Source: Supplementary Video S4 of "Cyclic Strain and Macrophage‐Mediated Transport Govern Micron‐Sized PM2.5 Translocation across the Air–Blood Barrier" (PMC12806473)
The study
The authors build a lung-chip model of the air-blood barrier from human epithelial, endothelial and macrophage-like cells, and test how cyclic stretch, particle size and macrophages affect the passage of polystyrene particles. They also look at what happens to particles that macrophages have taken up.

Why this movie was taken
It belongs to the work on the fate of taken-up particles. It shows macrophage-like cells alone in a glass-bottom dish, not on the chip and not stretched: human THP-1 cells differentiated with PMA (dTHP-1), given 2 µm polystyrene particles for 4 h, then treated with 10 µM A23187, a calcium ionophore. Another movie uses 5 µM. Blue: particles. Green: plasma membrane dye (CytoTrace). Red: lysosomes (LysoTracker). Grey: brightfield. Live confocal imaging at 37 °C and 5% CO2; one panel. The printed clock runs from 00:00 to 08:13, most likely min:s, about 10 s per frame. Whether 00:00 is the moment of drug addition is not stated. Scale bar 50 µm. Yellow boxes 1 to 4 were drawn by the authors.

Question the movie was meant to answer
What happens to the particles, the lysosomes and the cells during treatment with the ionophore?

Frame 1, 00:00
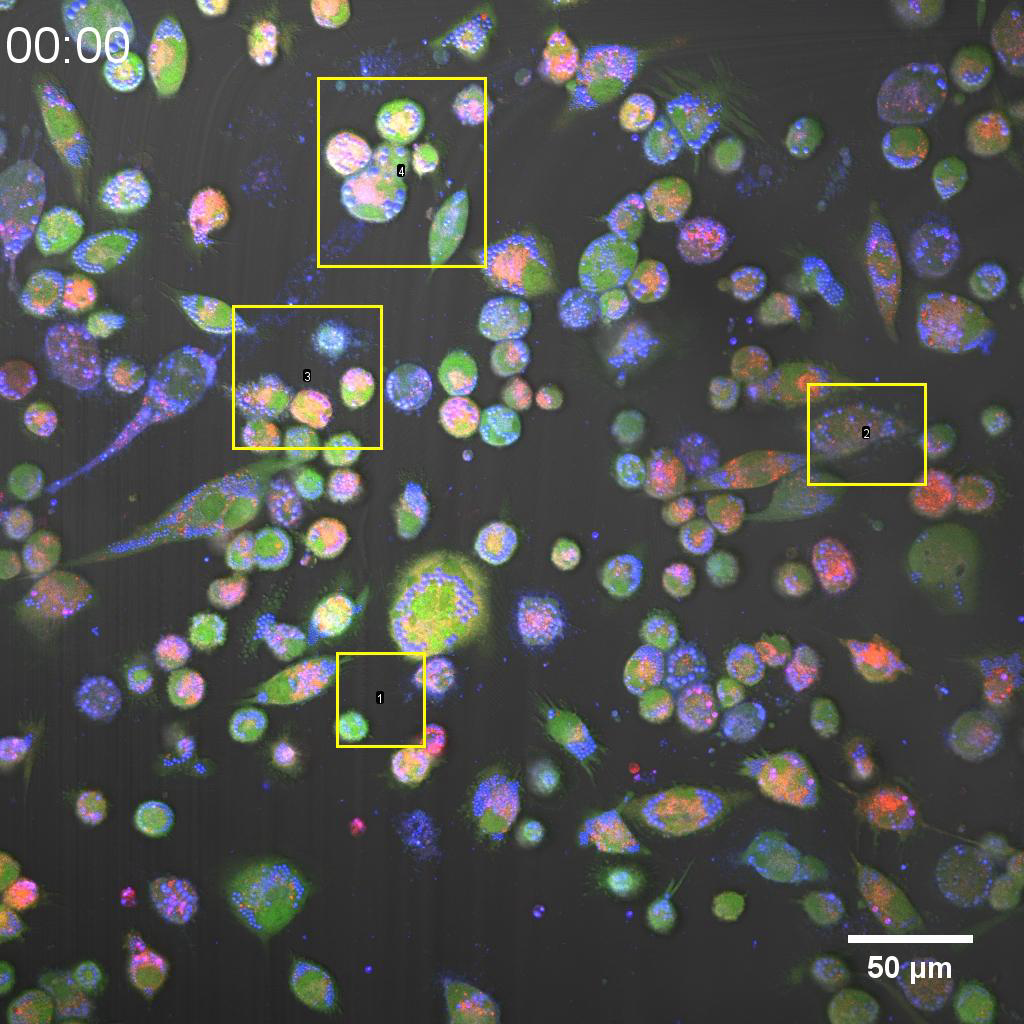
These are human THP-1 monocytes that PMA has turned into adherent macrophage-like cells. Such cells wrap actin-driven membrane around a particle, internalise it as a phagosome and fuse that with acidic, hydrolase-filled lysosomes. Polystyrene resists those enzymes, so the cargo stays until the cell expels it, divides or dies. A23187 carries Ca2+ across membranes in exchange for protons. In other cells, raised cytosolic Ca2+ drives lysosomes to fuse with the plasma membrane, while overload can cause blebbing and lysis. The test is therefore whether particles leave by exocytosis or by rupture of the cell. LysoTracker needs acidity to accumulate, so its loss could mean lysosome discharge, leakage or simple neutralisation.

At this first time point most cells are heavily loaded, with dozens of particles packed around a particle-free area that is probably the nucleus. Many retain LysoTracker among the particles, so acidic compartments persist, although overlap alone does not prove that each particle sits in a lysosome. Spindle-shaped and spread cells with fine protrusions are still adherent; many others are round, from weak attachment or early stress. Scattered particles and particle-rich patches without a clear cell body show that some cargo already lies outside intact cells, so later extracellular particles are not automatically newly released.

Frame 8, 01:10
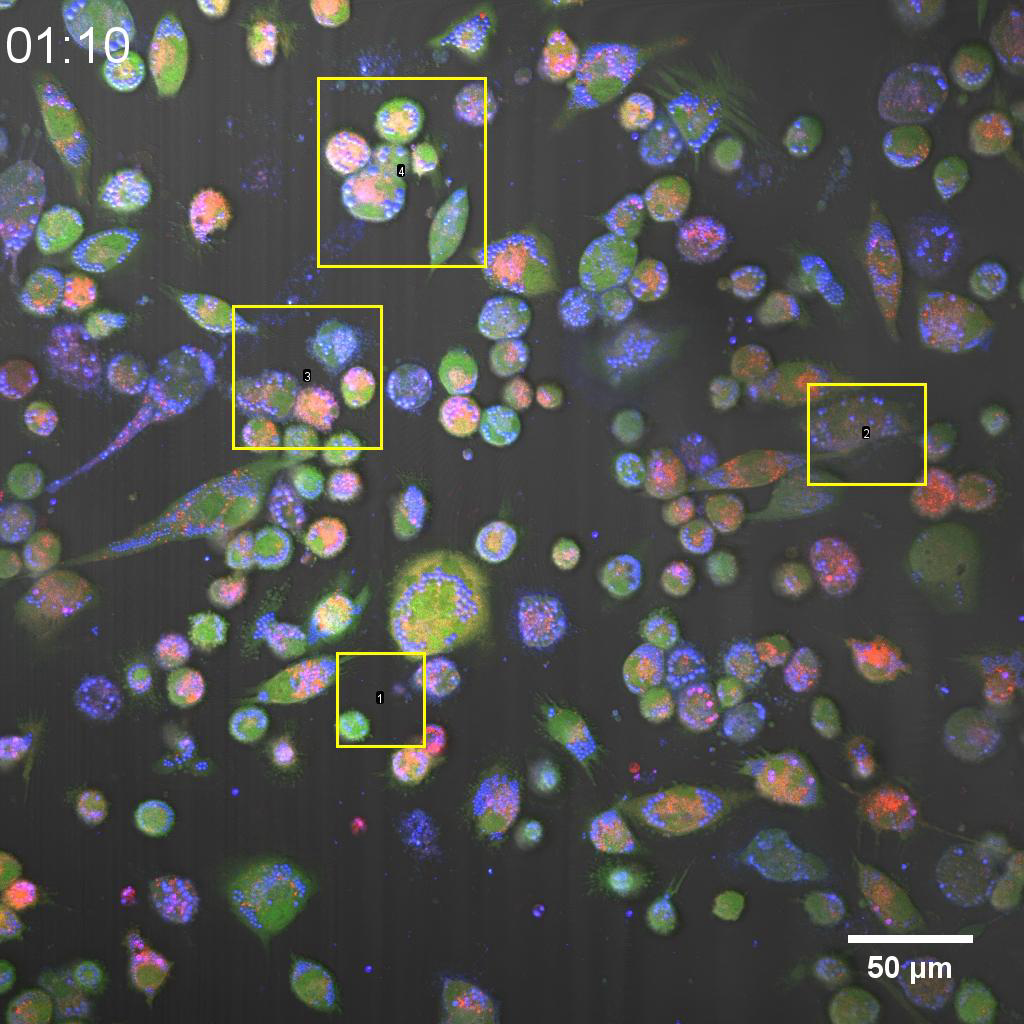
A minority of cells are starting to fail while most of the population holds. In box 3, the compact upper cell enlarges into a broader, smoother body, its left-hand neighbour swells and blurs, and the LysoTracker-rich cell between them becomes paler and lumpier. The cell in box 2 also broadens, and its particles lie farther apart. Near the upper right, one round cell loses most of its body and LysoTracker signal, yet its particles stay clustered where it was. This fits swelling and membrane failure better than selective exocytosis, probably because Ca2+ overload impairs volume control and water enters. Flattening or a shift out of focus could explain part of it.

Most other cells, including those in box 4, keep their particles and LysoTracker. Acidity has therefore not collapsed across the population, which argues against rapid, uniform neutralisation by the ionophore's proton exchange. The uneven timing probably reflects differences in Ca2+ load or prior damage. In box 1, a blurred particle-channel spot has just appeared a few micrometres from a particle-laden cell. It may be cargo leaving that cell, but no exit is visible and something settling into focus would look the same.

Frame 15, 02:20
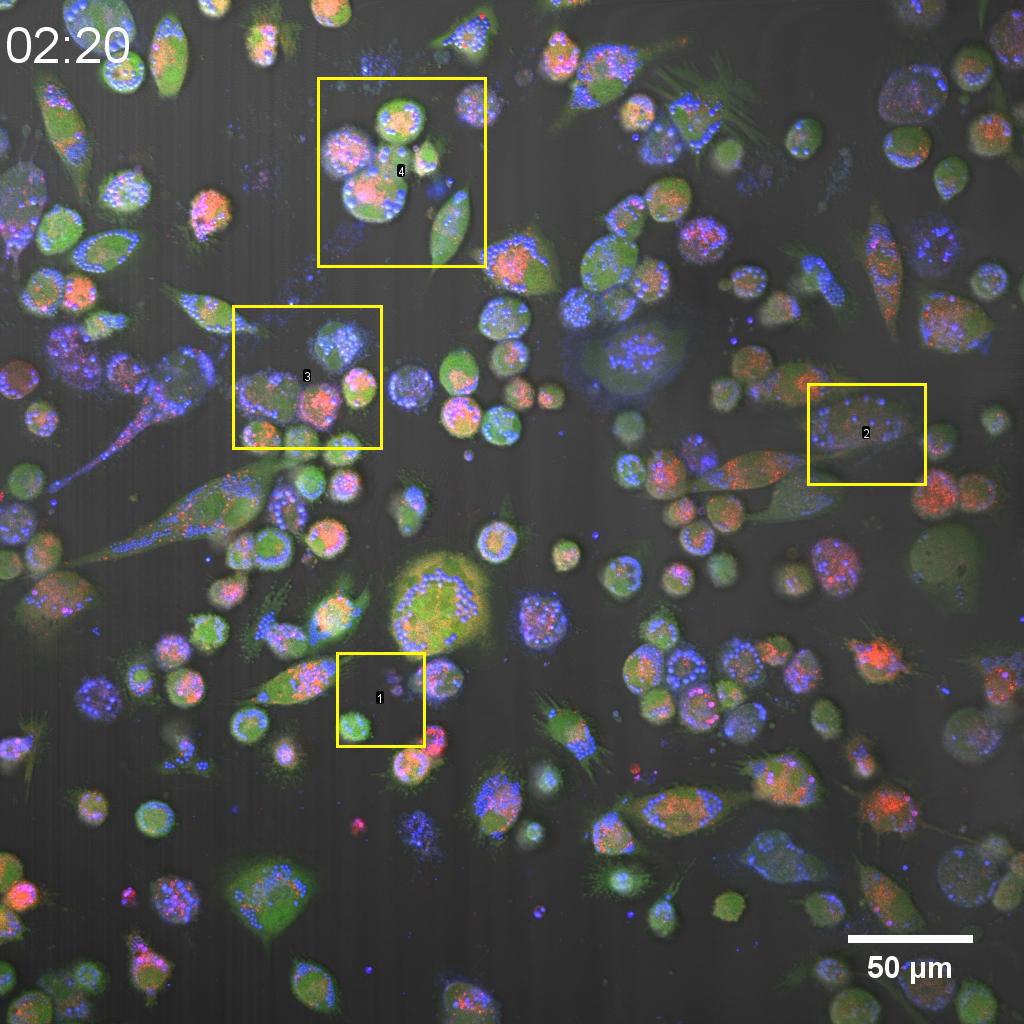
Swelling spreads to further cells one at a time, while most neighbours keep their shape, particles and LysoTracker. In box 4, the upper-left cell expands and its dense LysoTracker signal becomes paler and more broken up as its particles separate. Dilution of the acidic compartments through a larger cell, or their partial loss, could both explain this. To the right of box 3, a blurred, particle-rich cell develops a broad, pale envelope around a still-central particle cluster. This resembles ballooning as membrane lifts from the cell body, probably from water entry and weakened cortical attachment, although some of it may be a focus shift.

The extracellular spot in box 1 has become two rounded bodies, both carrying LysoTracker signal, while the particle-laden cell beside it pushes out a pale lobe on the same side. Lysosome-derived material or a shed bleb fits this better than bare particles, though the exit itself is not seen. In box 4 a second object, a particle cloud without LysoTracker, fades in from a faint blur beside the spindle-shaped cell from about 02:00. That looks more like particles sinking into focus than release. The swollen cells still retain most of their cargo, so swelling does not immediately empty them.

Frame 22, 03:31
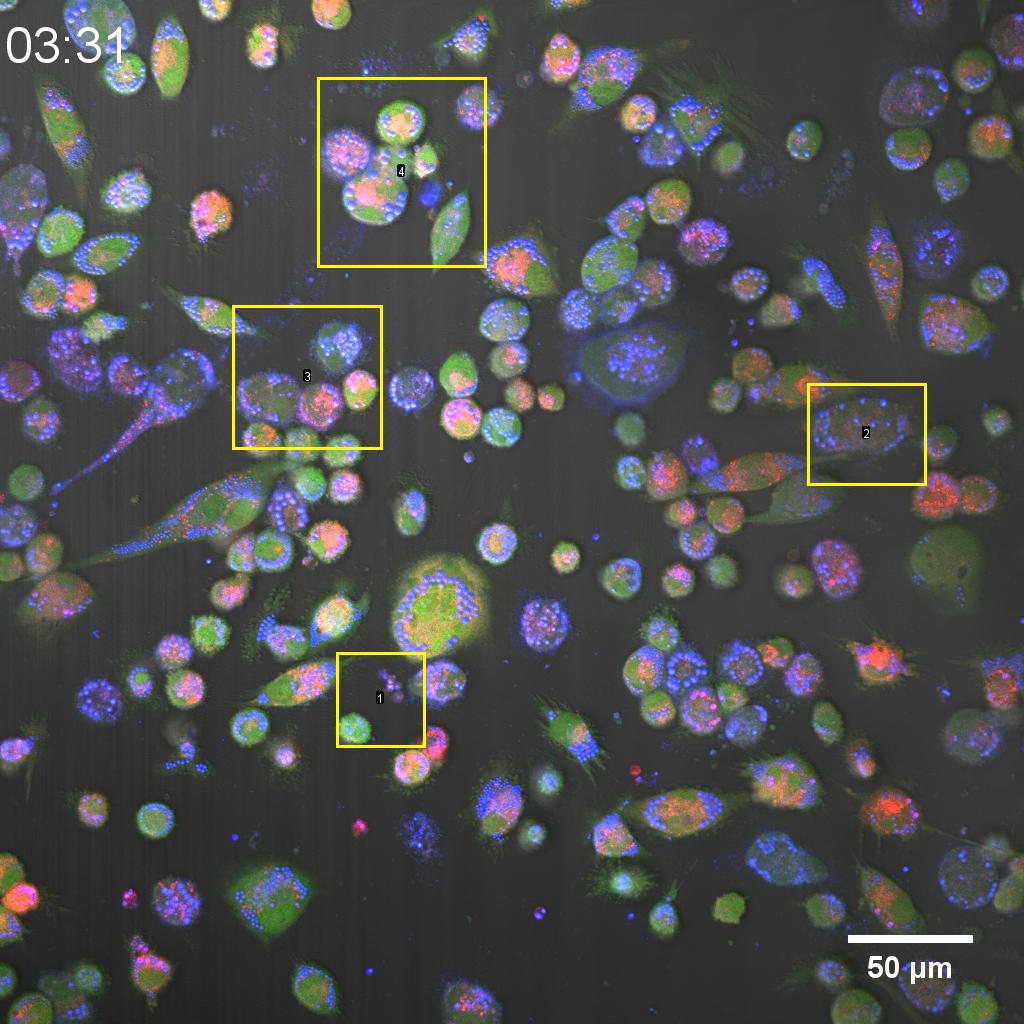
The population has entered a slower phase: cells that were already swollen stay swollen and keep their particles, and few new cells fail. The ballooned cell to the right of box 3 keeps its central particle cluster while the lower edge of its envelope sharpens into a continuous line, as expected for lifted membrane or an edge coming into focus. The cells in boxes 2 and 3 also hold their broad outlines and cargo. Swelling therefore does not lead to immediate rupture here, perhaps because the membrane is intact or because only small leaks have formed, too small for 2 µm particles to pass. Particle-channel signal begins to rise across many cells, partly because beads come into focus, as in box 2, and partly as a diffuse gain whose source is unclear.

In box 1, the extracellular cluster grows from two bodies to at least four, still with LysoTracker signal and still beside the lobed cell. Stepwise growth next to one cell makes shedding or release from it plausible, although none is seen crossing the membrane. The box 4 cloud becomes brighter and more compact without LysoTracker, probably by settling. Most neighbours keep LysoTracker, so there is still no sign of population-wide lysosome discharge or neutralisation.

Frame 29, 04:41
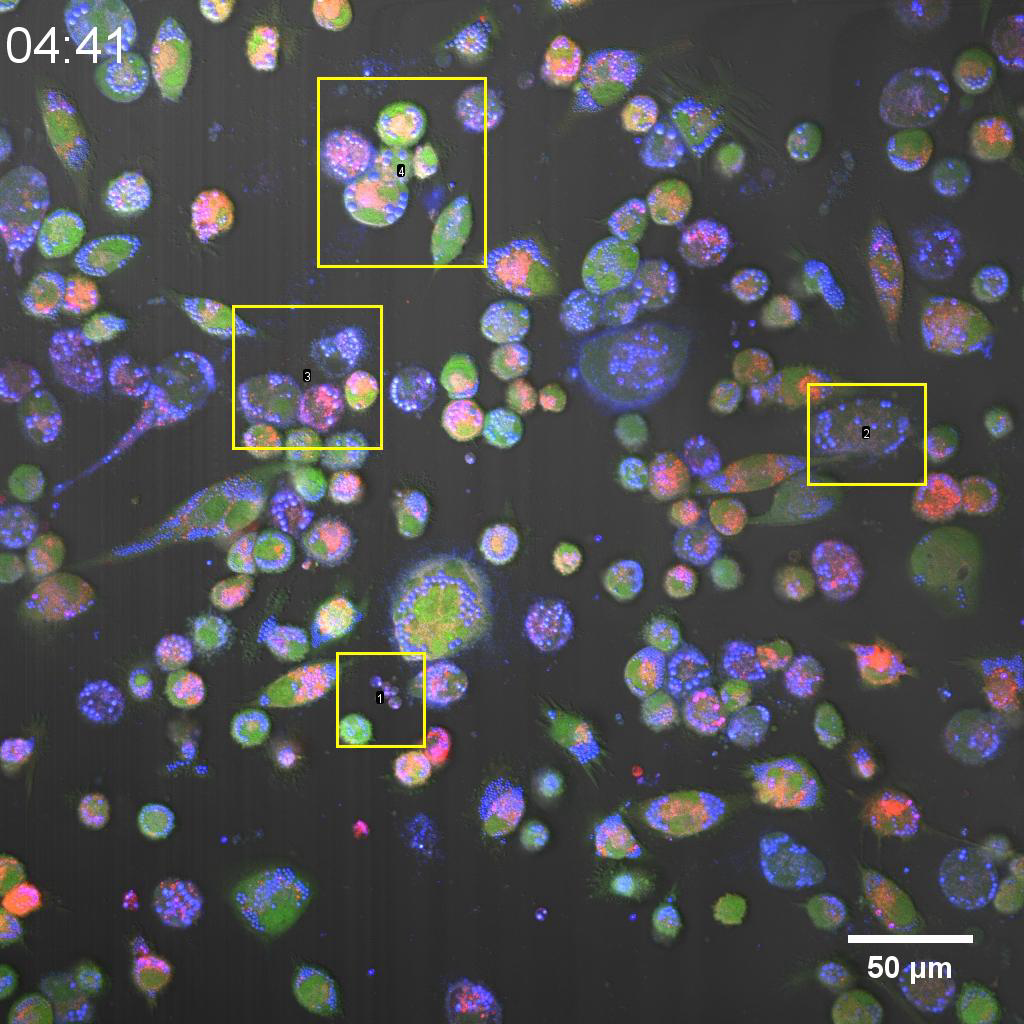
Failure picks up again in scattered cells, and box 3 now shows a cell losing its contents while keeping its cargo. Its upper cell holds its dye until about 04:11, then loses most of it within about 20 s, yet the particles stay clumped in a faint remnant. The dye had filled the cell's smooth interior, so this abrupt loss fits a leaky membrane letting soluble contents out, while cytoskeletal or membrane remnants probably hold the 2 µm particles together.

The large cell above box 1 gains a fuzzy particle-channel fringe around its particle ring, and the ballooned cell beyond box 3 strengthens its margin; both fit membrane lifting or continuing water entry. The cell across the lower right corner of box 3 swells and loses LysoTracker signal. Below box 3, a compact LysoTracker-rich cell broadens and pales, and at the lower right a particle-laden cell rounds up as its beads spread apart.

In box 4 the extracellular cluster fades and loosens, so its earlier brightening was probably focus or drift, not release. In box 1 one of the bodies opens into a ring about 5 µm across, larger than a 2 µm particle, so a membrane-bound vesicle or bleb carrying cargo is likely. Many neighbours keep LysoTracker, and no intact cell visibly expels particles.

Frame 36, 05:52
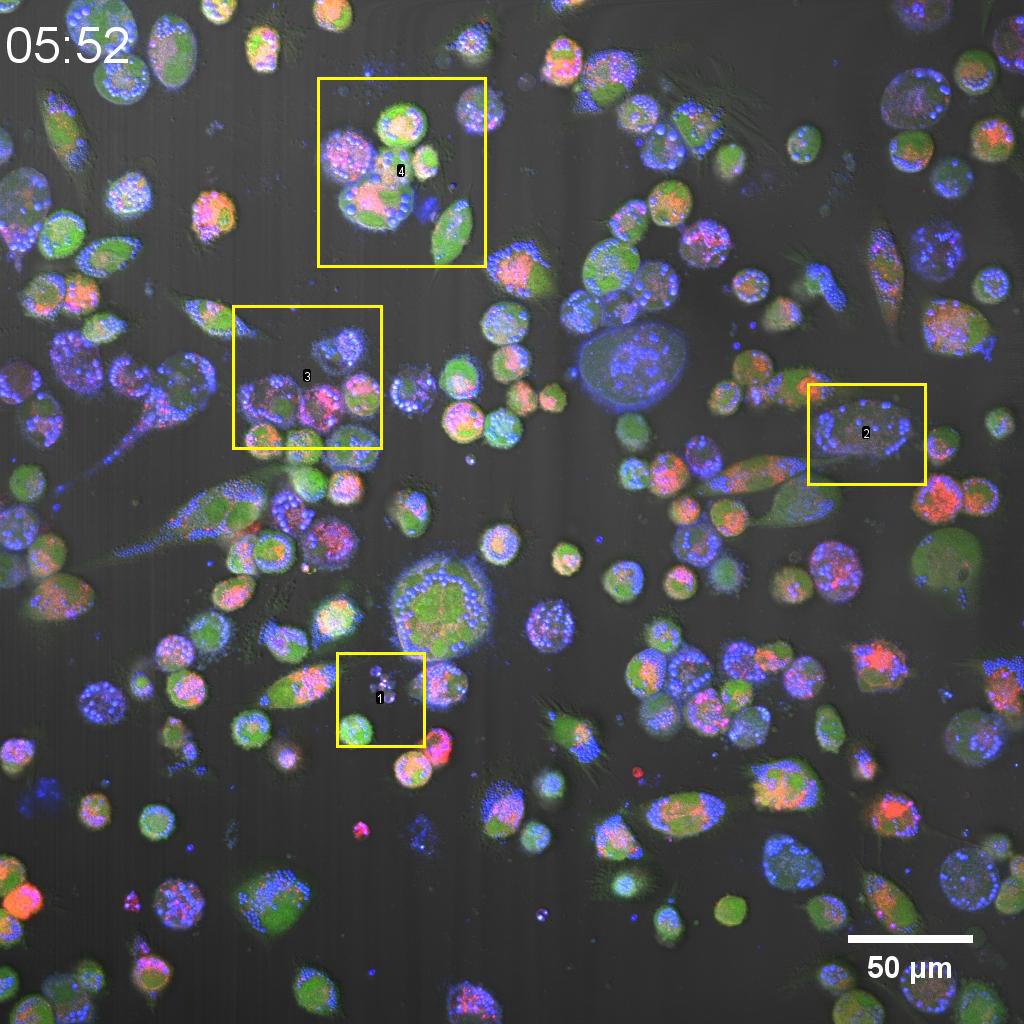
Cells keep failing one by one, and some fail abruptly. Below box 3, the LysoTracker-rich cell that had broadened earlier holds steady until late in the interval, then loses much of its remaining cell-dye signal and becomes darker and lumpier within about 10 s. That speed suggests sudden permeabilisation after a slower build-up of Ca2+ and osmotic stress. LysoTracker signal remains in patches, so not all acidic compartments have collapsed with it. The bright cell at the right of box 3 also broadens and pales, more gradually. Near the upper left, a spindle-shaped cell becomes a paler oval with its particles still bunched at one end, so elongated, adherent cells are vulnerable too.

The ballooned cell beyond box 3 and the large cell above box 1 gain still brighter, continuous margins around their cargo. This strengthens the case for lifted membrane, though a focus change could contribute. The box 4 extracellular cluster is compact again, consistent with drift. The box 1 cluster now includes several ring-shaped bodies with LysoTracker signal, as expected for vesicles or blebs that took acidic compartments with them. Many cells retain LysoTracker, and no particle is seen leaving one.

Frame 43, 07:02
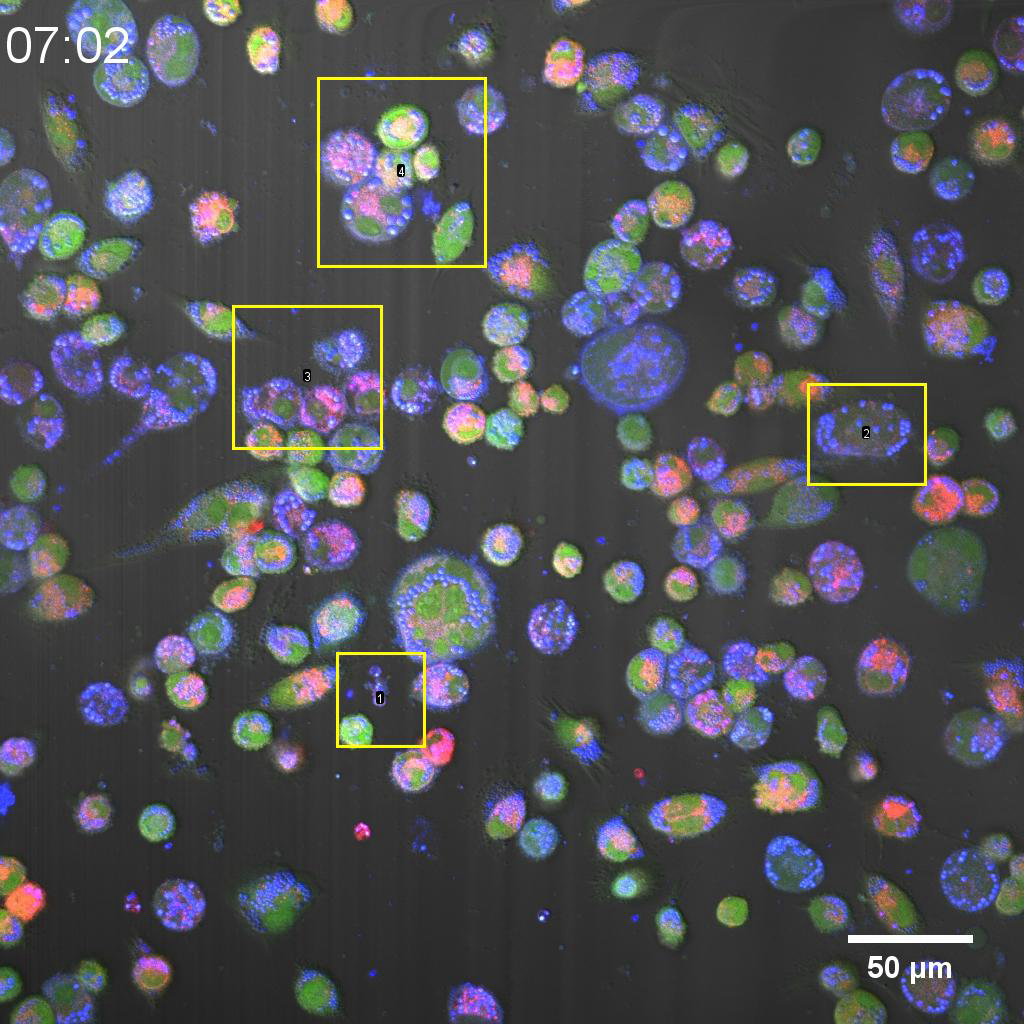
Membrane failure keeps spreading cell by cell, and cells that had held out longest near the boxes now join in. The right-hand cell in box 3, already pale, changes little for the first half of the interval, then loses most of its remaining cell-dye signal within about 20 s (06:22 to 06:42) while its particles and LysoTracker-positive patches remain. This again suggests permeabilisation that lets small molecules out before the 2 µm cargo. The lower cell in box 4 swells into a rounder, clearer body, with separated particles around distinct nucleus-like areas. Left of the large cell above box 1, an irregular cell becomes a smooth, pale oval. At the lower right, a ragged, LysoTracker-rich cell also rounds up, probably as swelling and cytoskeletal weakening smooth its surface.

A free particle clump at the lower left brightens, then drifts to the field edge, so extracellular cargo does move independently. The bodies in box 1 keep their particle signal but lose more than half of their LysoTracker signal, so any acidic compartments among them are probably leaking or neutralising outside the cell. A single bright particle without LysoTracker also appears in box 1 near the round cell, without a visible source. Many cells still retain LysoTracker, and no intact cell visibly expels its load.

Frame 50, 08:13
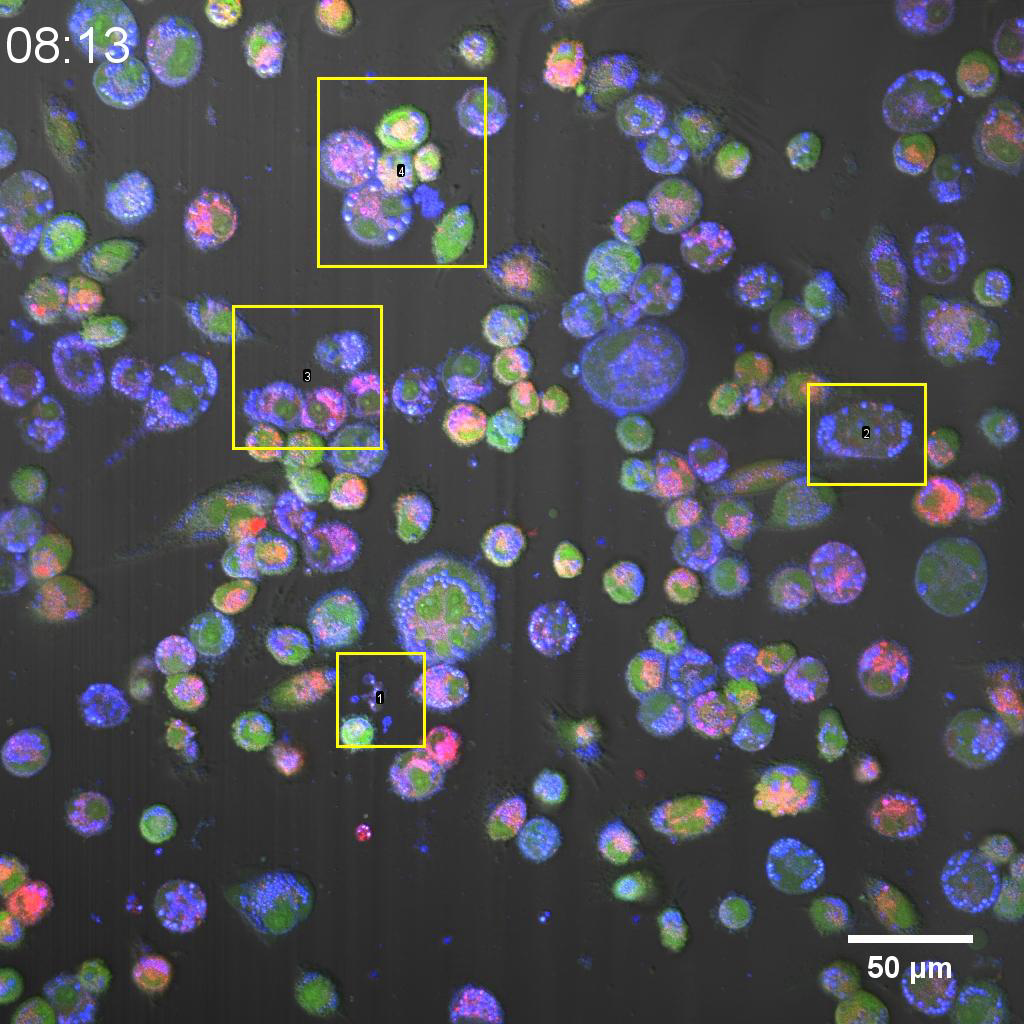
Cell failure continues to spread one cell at a time to the end, now over more cells than in any interval since the first, and the particles mostly stay with the failing cells. Toward the upper left, a ragged, LysoTracker-rich cell rounds into a larger body with its acidic compartments spread around a nucleus-like area. The cell just below box 1 broadens gradually as its particles separate. At the lower left, a fringed, adherent cell gains a smooth envelope, probably as membrane lifts from its weakened cortex.

Above and right of box 2, a large ragged cell pushes out pale lobes from its margin and loses about half of its LysoTracker signal while its particles remain. Lysosome leakage, loss of acidity or dilution by swelling could explain this; discharge would not require the particles to leave too.

The box 4 clump brightens and sharpens again, and another clump appears in box 1 at about 08:00, both without LysoTracker or a visible source, so drift remains likely. Many neighbours still keep LysoTracker. Over these eight minutes, swelling and permeabilisation are clearer than particle exocytosis, but without an untreated control here, the ionophore's share of the damage stays uncertain.

